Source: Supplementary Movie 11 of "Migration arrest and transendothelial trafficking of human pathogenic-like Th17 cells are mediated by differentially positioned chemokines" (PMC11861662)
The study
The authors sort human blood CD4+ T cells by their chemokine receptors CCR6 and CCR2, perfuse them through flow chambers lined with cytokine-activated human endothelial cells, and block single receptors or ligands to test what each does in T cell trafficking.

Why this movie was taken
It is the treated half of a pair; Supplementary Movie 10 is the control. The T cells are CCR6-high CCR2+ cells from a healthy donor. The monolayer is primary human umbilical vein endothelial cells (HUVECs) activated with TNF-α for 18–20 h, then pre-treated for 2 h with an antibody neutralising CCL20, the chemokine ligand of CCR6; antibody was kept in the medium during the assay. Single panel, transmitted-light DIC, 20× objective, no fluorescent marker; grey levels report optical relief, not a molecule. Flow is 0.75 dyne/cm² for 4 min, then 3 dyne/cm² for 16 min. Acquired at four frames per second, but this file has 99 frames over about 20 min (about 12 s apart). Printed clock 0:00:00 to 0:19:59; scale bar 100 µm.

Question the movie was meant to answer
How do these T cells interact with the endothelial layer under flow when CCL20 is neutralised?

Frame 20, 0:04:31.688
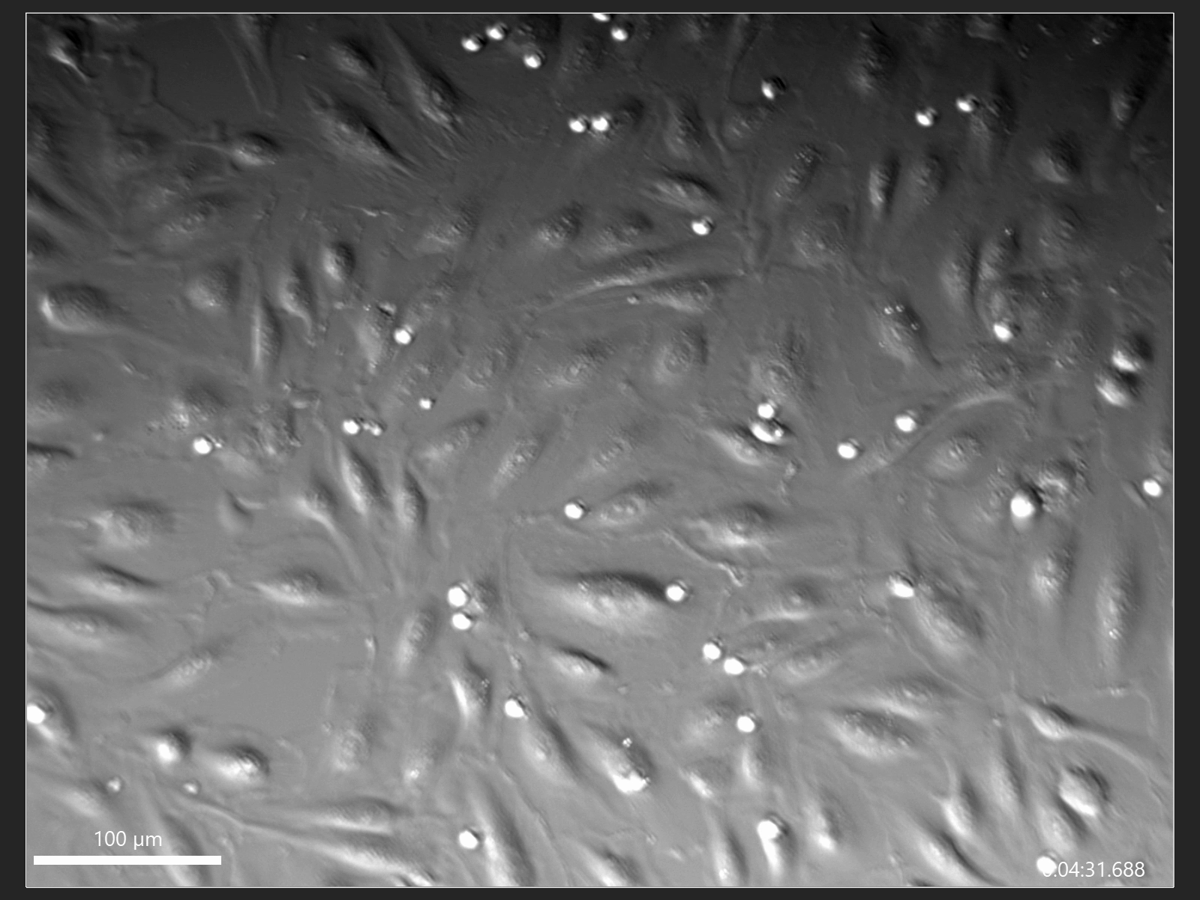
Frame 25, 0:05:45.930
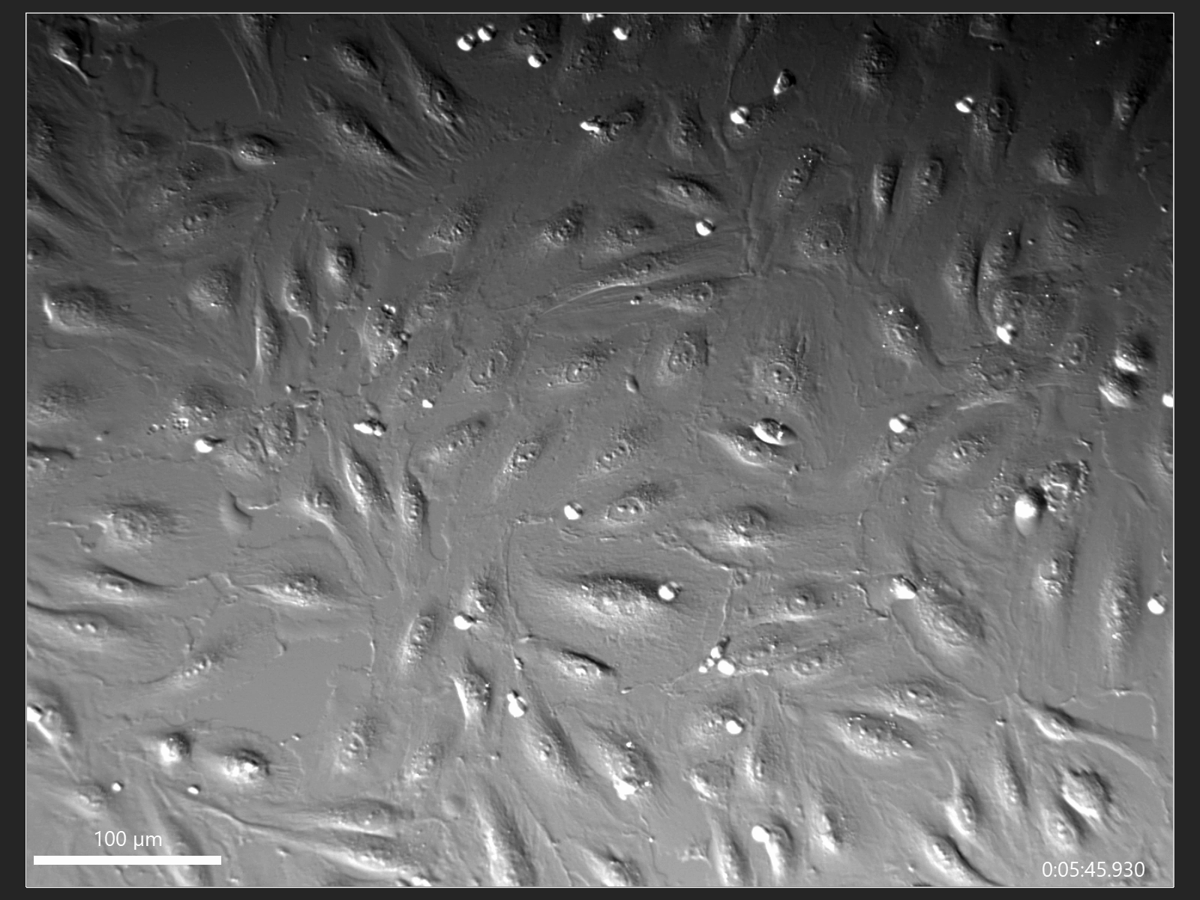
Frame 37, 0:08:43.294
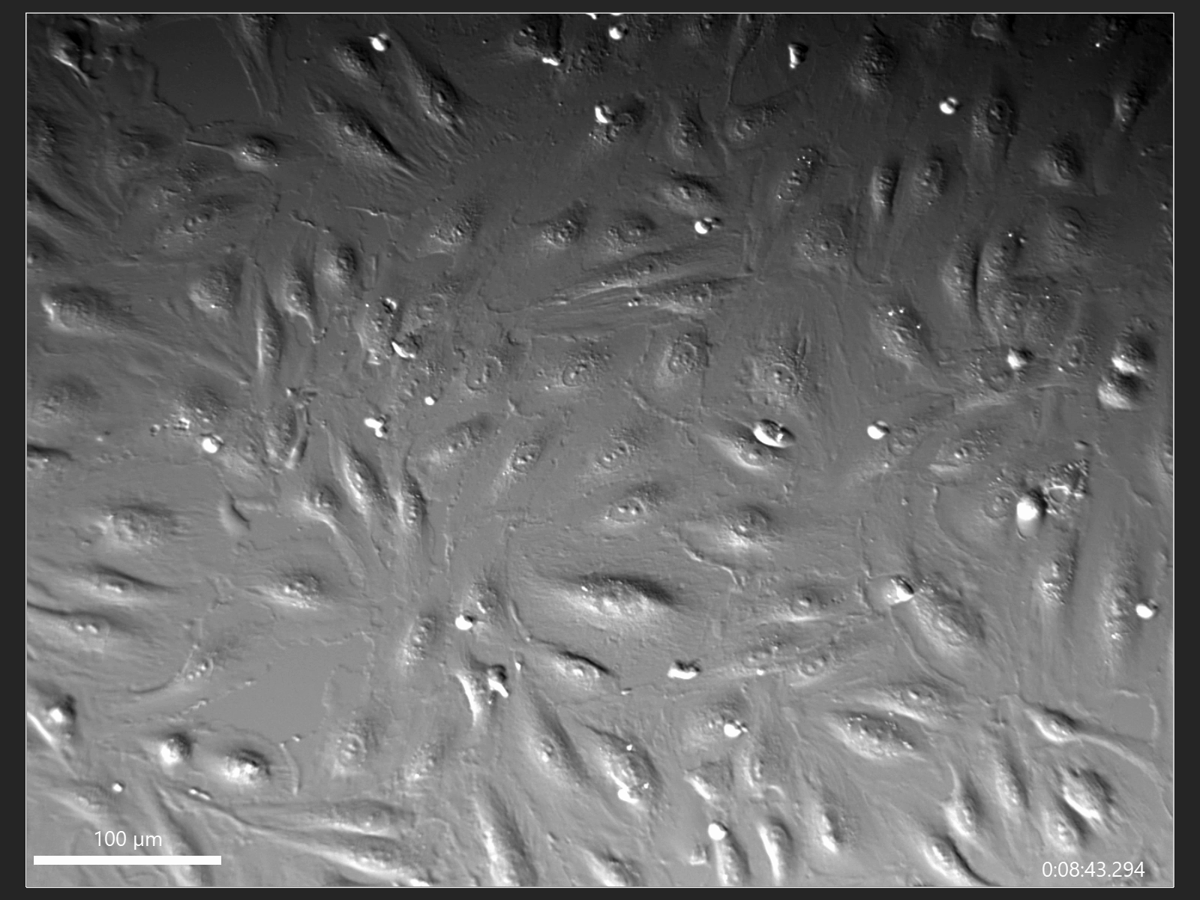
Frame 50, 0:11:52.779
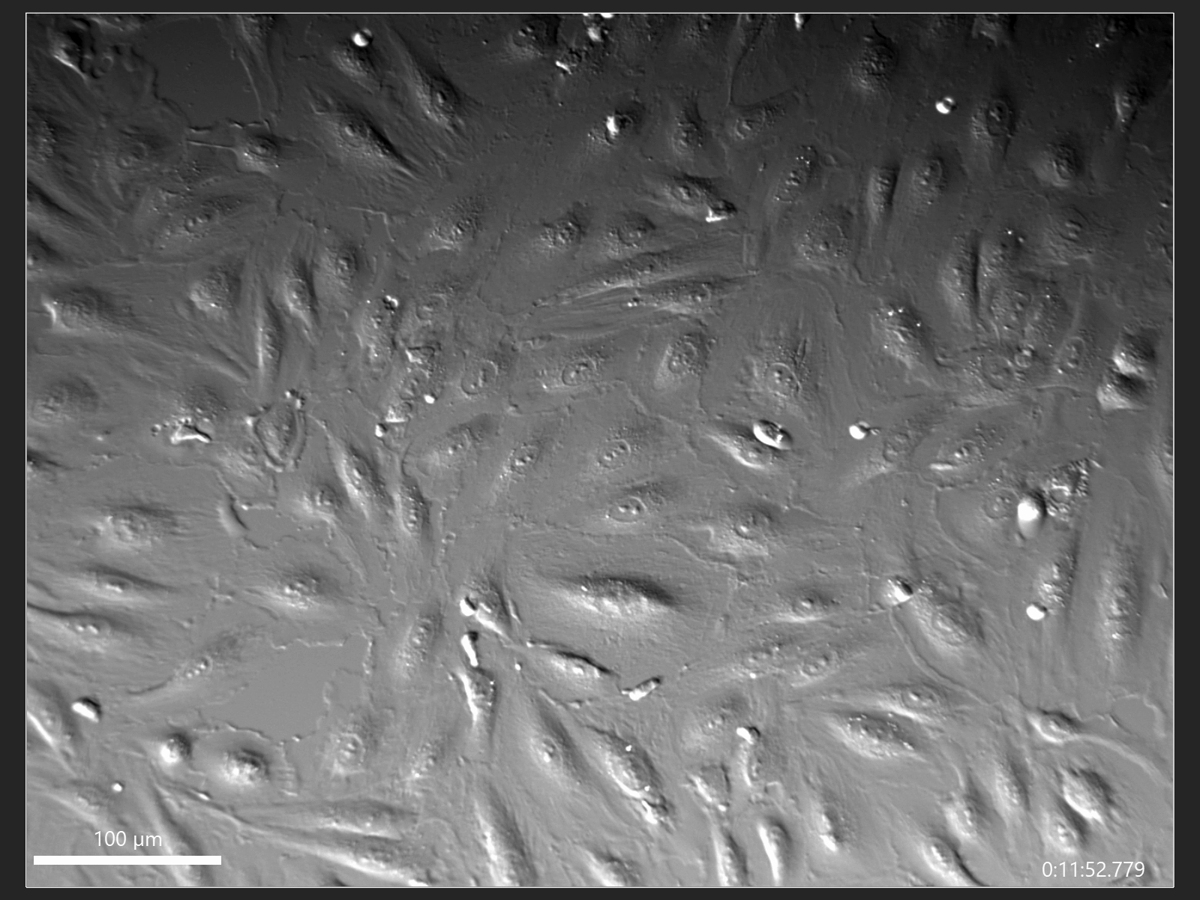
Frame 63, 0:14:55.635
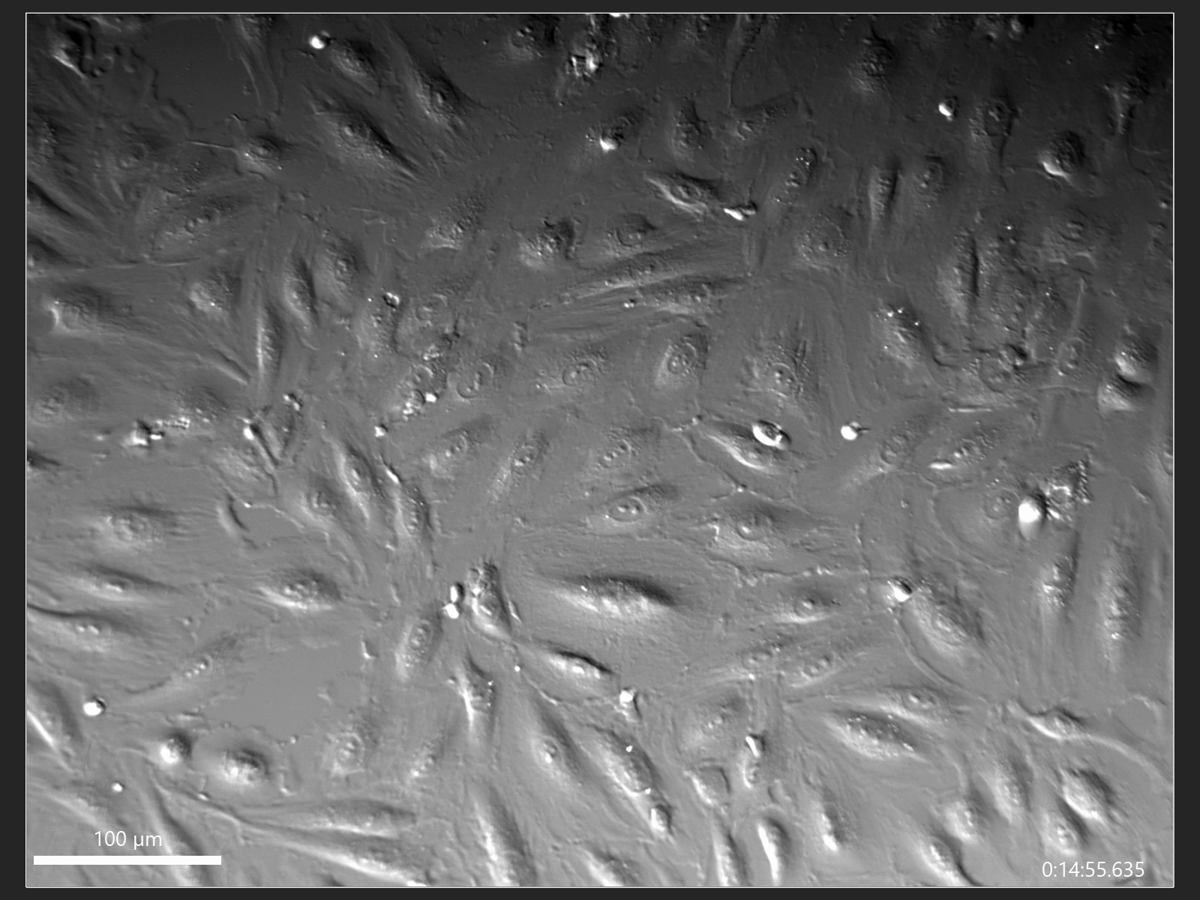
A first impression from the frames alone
Very slow downstream creep of 'arrested' round T cells, which ends or reverses around the time of protrusion. Seen: at 3 dyne/cm² these cells look arrested in any single interval, yet against fixed endothelial landmarks they drift steadily downstream while round. The first moves roughly 25 µm from 5:16 to 12:49 (about 0.05-0.06 µm/s), the second roughly 10 µm from 5:16 to 10:40. This is over tenfold slower than the rolling here and below the crawling speeds. The first stops at about the time small lobes appear on its upstream side (near 12:49). The second pauses, elongates by 14:55, then shifts slightly upstream. Known: selectin or α4 integrin bonds give rolling, and high-affinity LFA-1 gives arrest and upstream crawling. Inference: these cells may sit in an intermediate state, with integrin bonds too many to roll but too dynamic or too poorly linked to actin to hold. If CCL20 normally shortens this state, the antibody may expose it. The notes describe these cells mainly as held.

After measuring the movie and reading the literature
Some attached, round T cells slide very slowly
Two human T cells that look stopped on activated endothelium were in fact moving steadily one way at a few micrometres per minute while still round, and similar tracks appear in a movie of untreated cells, so the CCL20-blocking antibody is not needed for it.

What could not be tested comes first: no movie used blocks an integrin or reverses flow, and flow direction is not independently signed. Cause is therefore open, and downstream is inferred from leftward motion.

The two named cells do move. Against the endothelium, the first slid 27 µm left between 5:16 and 13:03, all 32 intervals the same way, at 0.056 µm/s, then nearly stopped. It was smooth and round until small lobes appeared on its right side by 11:52. The second crept at 0.037 µm/s before the shear rose and at the same rate afterwards, covering 12 µm more. It halted for about three minutes while still round, then elongated and moved 8 µm back. Local drift is under 1 µm. So the end of creep came close to protrusion in one of two cells; in the other, elongation accompanied the reversal but not the halt.

Ten of 44 non-static tracks in Movie 11 had straight round stretches to the left, four to the right and eleven obliquely; these are tracks, some split, not certified cells. Non-round windows there lean right, 126 to 20.

The antibody is not required. Untreated Movie 5 has ten such left tracks, at almost the same median speed, and its montage shows round cells sliding for minutes. The paired control has four, but few round cells and different contrast. Left shares of moving round windows are 110/214 with antibody, 13/30 in its control and 70/151 untreated. Movies 8 and 12 show no left bias. With one field each, an effect on duration cannot be judged. In Movie 5 non-round windows lean left too, so reversal with spreading is not general.

Two readings remain close. Labile bonds may let an unpolarised cell slip with the flow, about 45%. Or the cell may crawl with the flow on a hidden front, about 40%; the unchanged speed across a fourfold rise in shear, in one cell, favours this. CD4+ T cells on VCAM-1 are known to move downstream before visible polarity, and LFA-1 on ICAM-1 drives upstream motion.

The paper scores arrest as stopped for over 10 s and plots only rolling, arrest and transmigration in Fig. 4c. A creeping cell moves about 0.6 µm in that time and would probably be scored as arrested. I found no mention of creep in the passages read. This is a real, unreported detail, close to known integrin-dependent migration with and against flow, and not evidence about CCL20.

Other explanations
(1) Active crawling with flow by barely polarised cells, about 40%: for it, the unchanged speed across the shear step, the halts and variable speed, and reports that T cells on VCAM-1 move downstream before visible polarity; against it, smooth round outline for minutes. 14-s DIC frames cannot separate this from sliding. (2) Anti-CCL20-specific effect, about 5%: for it, 10 left tracks vs 4 in Movie 10; against it, 10 in untreated Movie 5 and similar left shares in all three; one field per condition with different contrast and few round cells in Movie 10, so an effect on duration is untestable. (3) Stage or endothelial drift: excluded for the two named cells, under 1 µm against 12-27 µm. (4) Dying cells dragged by flow: unlikely for the two named cells, which later protrude or elongate; not checked for the others.

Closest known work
Nearest, PMC6527389 (opened): human CD4+ T cells after rolling and arrest on TNF-activated HUVEC and on recombinant surfaces. Same: downstream motion on VCAM-1, or on HUVEC with LFA-1 blocked, beginning on VCAM-1 before visible polarity; upstream with ICAM-1/LFA-1; some ICAM-1 cells start downstream and turn upstream within 30 s. Left as new: minutes-long one-way motion of cells that stay round with LFA-1 not blocked, then halt or reversal, seen in two cells. PMC10651737 (review, opened at keyword passages): VLA-4/VCAM-1 gives transient bonds and downstream migration, LFA-1 strong adhesion and upstream migration. Abstract only, not opened: PMC10204262, PMC5741619, PMC13115945. The pre-2013 slow-rolling literature was hardly covered by this search, so absence from print is not established.

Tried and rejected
First tracker failed from wrong starting coordinates and was replaced (then 11). Flow sign from the shift at the shear increase: Movie 11 median -0.1 µm (5 left, 3 right beyond 2 µm), Movie 10 6/4, Movie 5 9/3, Movie 8 4/7, Movie 12 6/1: at best weak support for leftward flow in Movies 5 and 12. Closing fast frames gave no moving cell to sign the flow. Movie 9 dropped: frame 80 reads 0:07:37 after frame 45 reads 0:14:28. Rejected: more creep because of the antibody; a general rule that spread cells go upstream; a general rule that creep ends at spreading. The roundness measure is the shape of the bright half of a DIC cell and depends on contrast, so counts across movies are rough.

